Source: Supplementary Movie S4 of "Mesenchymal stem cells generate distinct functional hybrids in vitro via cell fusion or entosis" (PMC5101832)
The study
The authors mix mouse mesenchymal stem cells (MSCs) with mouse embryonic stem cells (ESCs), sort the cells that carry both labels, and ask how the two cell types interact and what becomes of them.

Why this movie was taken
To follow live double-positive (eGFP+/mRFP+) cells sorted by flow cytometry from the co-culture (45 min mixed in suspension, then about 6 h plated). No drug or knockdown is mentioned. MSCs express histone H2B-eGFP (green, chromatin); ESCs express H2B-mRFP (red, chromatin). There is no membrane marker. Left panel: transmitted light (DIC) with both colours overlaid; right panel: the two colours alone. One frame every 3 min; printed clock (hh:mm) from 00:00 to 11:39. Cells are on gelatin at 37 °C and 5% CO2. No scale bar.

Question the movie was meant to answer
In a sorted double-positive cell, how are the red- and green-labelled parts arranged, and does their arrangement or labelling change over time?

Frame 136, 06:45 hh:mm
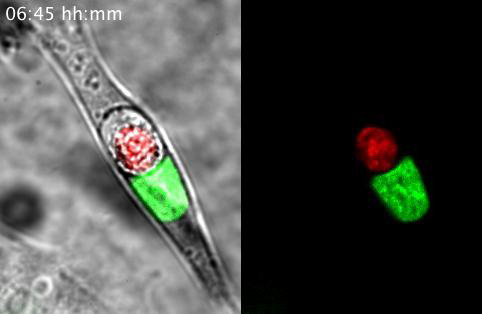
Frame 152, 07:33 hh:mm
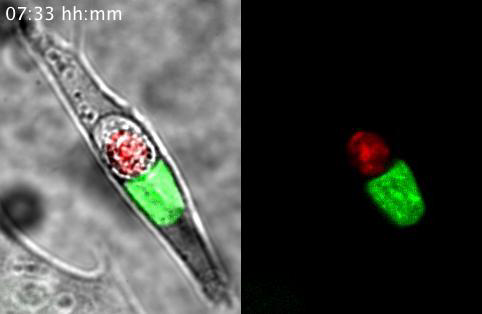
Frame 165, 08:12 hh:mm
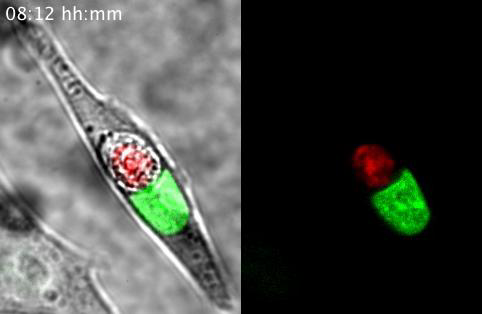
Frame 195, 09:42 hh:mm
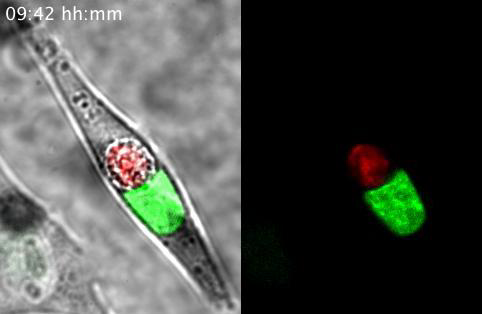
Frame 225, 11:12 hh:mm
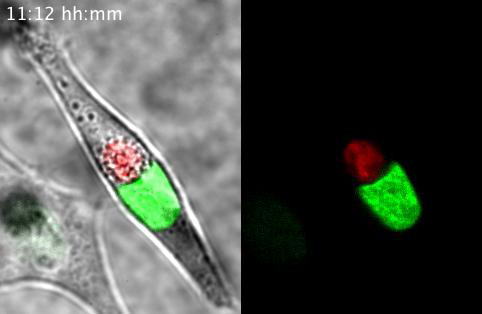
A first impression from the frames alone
The ESC compartment closes onto the nucleus while the nucleus keeps its size. Seen: the granular cap between ESC chromatin and the far rim is wide at 07:18, thin by 08:57 and almost gone by 09:42-09:57, leaving a round, tight boundary. The H2B-mRFP area hardly changes. Inference: water or cytoplasm is lost before nuclear breakdown. Known from other cell-in-cell systems: vacuoles holding dead inner cells shrink as the host digests them. Unusual here is that the cytoplasmic space is lost first, without pyknosis. An ESC nucleus moving to the centre of an unchanged body is a competing reading, but the outline itself looks smaller.

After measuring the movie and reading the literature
One swallowed stem cell shrinks around its nucleus
In one filmed cell, a stem cell trapped inside another loses roughly a quarter to a third of its visible outline in under three hours, mostly beside its nucleus, while the area of its labelled chromatin stays nearly flat during that step.

Two things could not be tested: three-dimensional volume, because the movie is one plane, and death or digestion, because no marker reports them. What follows rests on one cell.

An embryonic stem cell (ESC) sits in a pocket inside a spindle-shaped mesenchymal stem cell (MSC). For hours the pocket is egg-shaped, with labelled chromatin near the MSC nucleus and a granular cap on the far side. The first reader said the cap closes while the nucleus keeps its size. The closure is real. The far rim drifts slowly until about 07:30, then moves smoothly inwards until about 09:50, while the chromatin edges hardly move. The cap falls from 19 to 4 px, against noise of about 1 px. Semi-manual outlines put the area loss at 22-34%. During this step H2B area changes by only 1-5%.

The wider claim about the nucleus needs narrowing. H2B area fell 9-17%, depending on cut-off, just before and at the start of closure, and fell again at the end. Red signal was declining beforehand, so dimming may contribute. 'Cytoplasm first' therefore does not describe the whole sequence.

Centring of the nucleus is rejected: no lasting gap opens on the MSC side and the outline itself shrinks. Rounding up in depth remains open.

None of the five other movies repeats it. S7, labelled cell death, ends with a round, tight ESC without pyknosis, but its chromatin area fell by about 43%. In S3 the lower cell shows the reverse order by eye: chromatin condenses over about 24 minutes while the pocket stays large, and then the pocket collapses. The upper S3 cell does not collapse. The escaping ESC of S8 shows no such closure. S5 begins later and S6 concerns division. So the pattern holds in 1 of 3 collapsing or dying inner ESCs.

By inference, the best explanation is shrinkage of a dying inner cell and its vacuole. The paper reports death and degradation of internalised ESCs, but captions S4 only as internalization and does not describe shrinkage in the text read. Its electron micrograph shows a space around an internalised ESC. In tumour cells, staged entosis already has the inner cell shrinking before its chromatin condenses (PMC5624876), and a vacuole-shrinkage pathway is cited in PMC7822940. This is a single, measurable example of a known process in another cell pair. The different order in S3 is a lead, not a result; z-stacks with membrane, cytosol and lysosome markers would decide it.

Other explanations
1) Shape change in depth (rounding up or thickening in z, tilt) at constant volume: 0.25. For: single plane; the pocket goes from egg-shaped to round by eye; a 22-34% fall in area could arise this way. Against, weakly: H2B area is nearly flat in the step, MSC chromatin area does not fall, background sharpness is steady. Not excluded. 2) Contraction of a live ESC: 0.1. Against: monotone, with no re-expansion in the remaining 1.5 h, and DIC granules keep their positions in the kymograph. For: no death marker. 3) ESC nucleus moving to the centre of an unchanged body: 0.03. Against: the MSC-side gap stays 2-5 px and does not open lastingly, and the outline shrinks. 4) Segmentation or overlay artefact: 0.02. The rim movement is plain in the raw DIC kymograph from the blue channel and in full-colour frames.

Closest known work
Nearest: PMC5624876 (opened in passages), entosis stages in A431 and MCF7: stage I round nucleus with diffuse chromatin, stage II inner cell shrinks, stage III further decrease plus chromatin condensation. Same: inner-cell shrinkage precedes condensation. Differs: homotypic human tumour cells, with protrusions and irregular shape. Left as new: only a smooth, timed closure in one ESC inside an MSC. PMC7822940 (opened in passages): pH steps of entotic vacuoles; cites a PIKfyve/TRPML1 pathway controlling vacuole shrinkage. No nuclear-versus-cytoplasmic timing in the passages read. PMC10787830 (opened in passages): H2B-GFP movie of entosis, degradation over about 10 h; no compartment-versus-nucleus measurement found. The original PIKfyve and mTORC1 vacuole papers were not found and not read; a guessed id was unrelated.

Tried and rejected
Free ellipse tracking lost the lower outline after frame 157; later values discarded. The darkest-band rim path clamped at 20 px from about frame 195; not used there. Reverse rim tracking stayed several px outside the forward track even at the end and locked onto another band; not used, so forward tracking has no independent check after frame 187 except the kymograph and outlines. The fixed-prior outline failed at frame 229 (2480 versus 1592 px2). A contour plot failed on a coding error, redone in a check. The early dark ring in S7 encloses the MSC nucleus too, so it is the host outline; only H2B area was measured there (2623 px2 at frame 25, 1499 at 105, 2130 at 145 as signal became diffuse). Compartment size was not measured in S3 or S7. Nuclear centring tested and rejected.

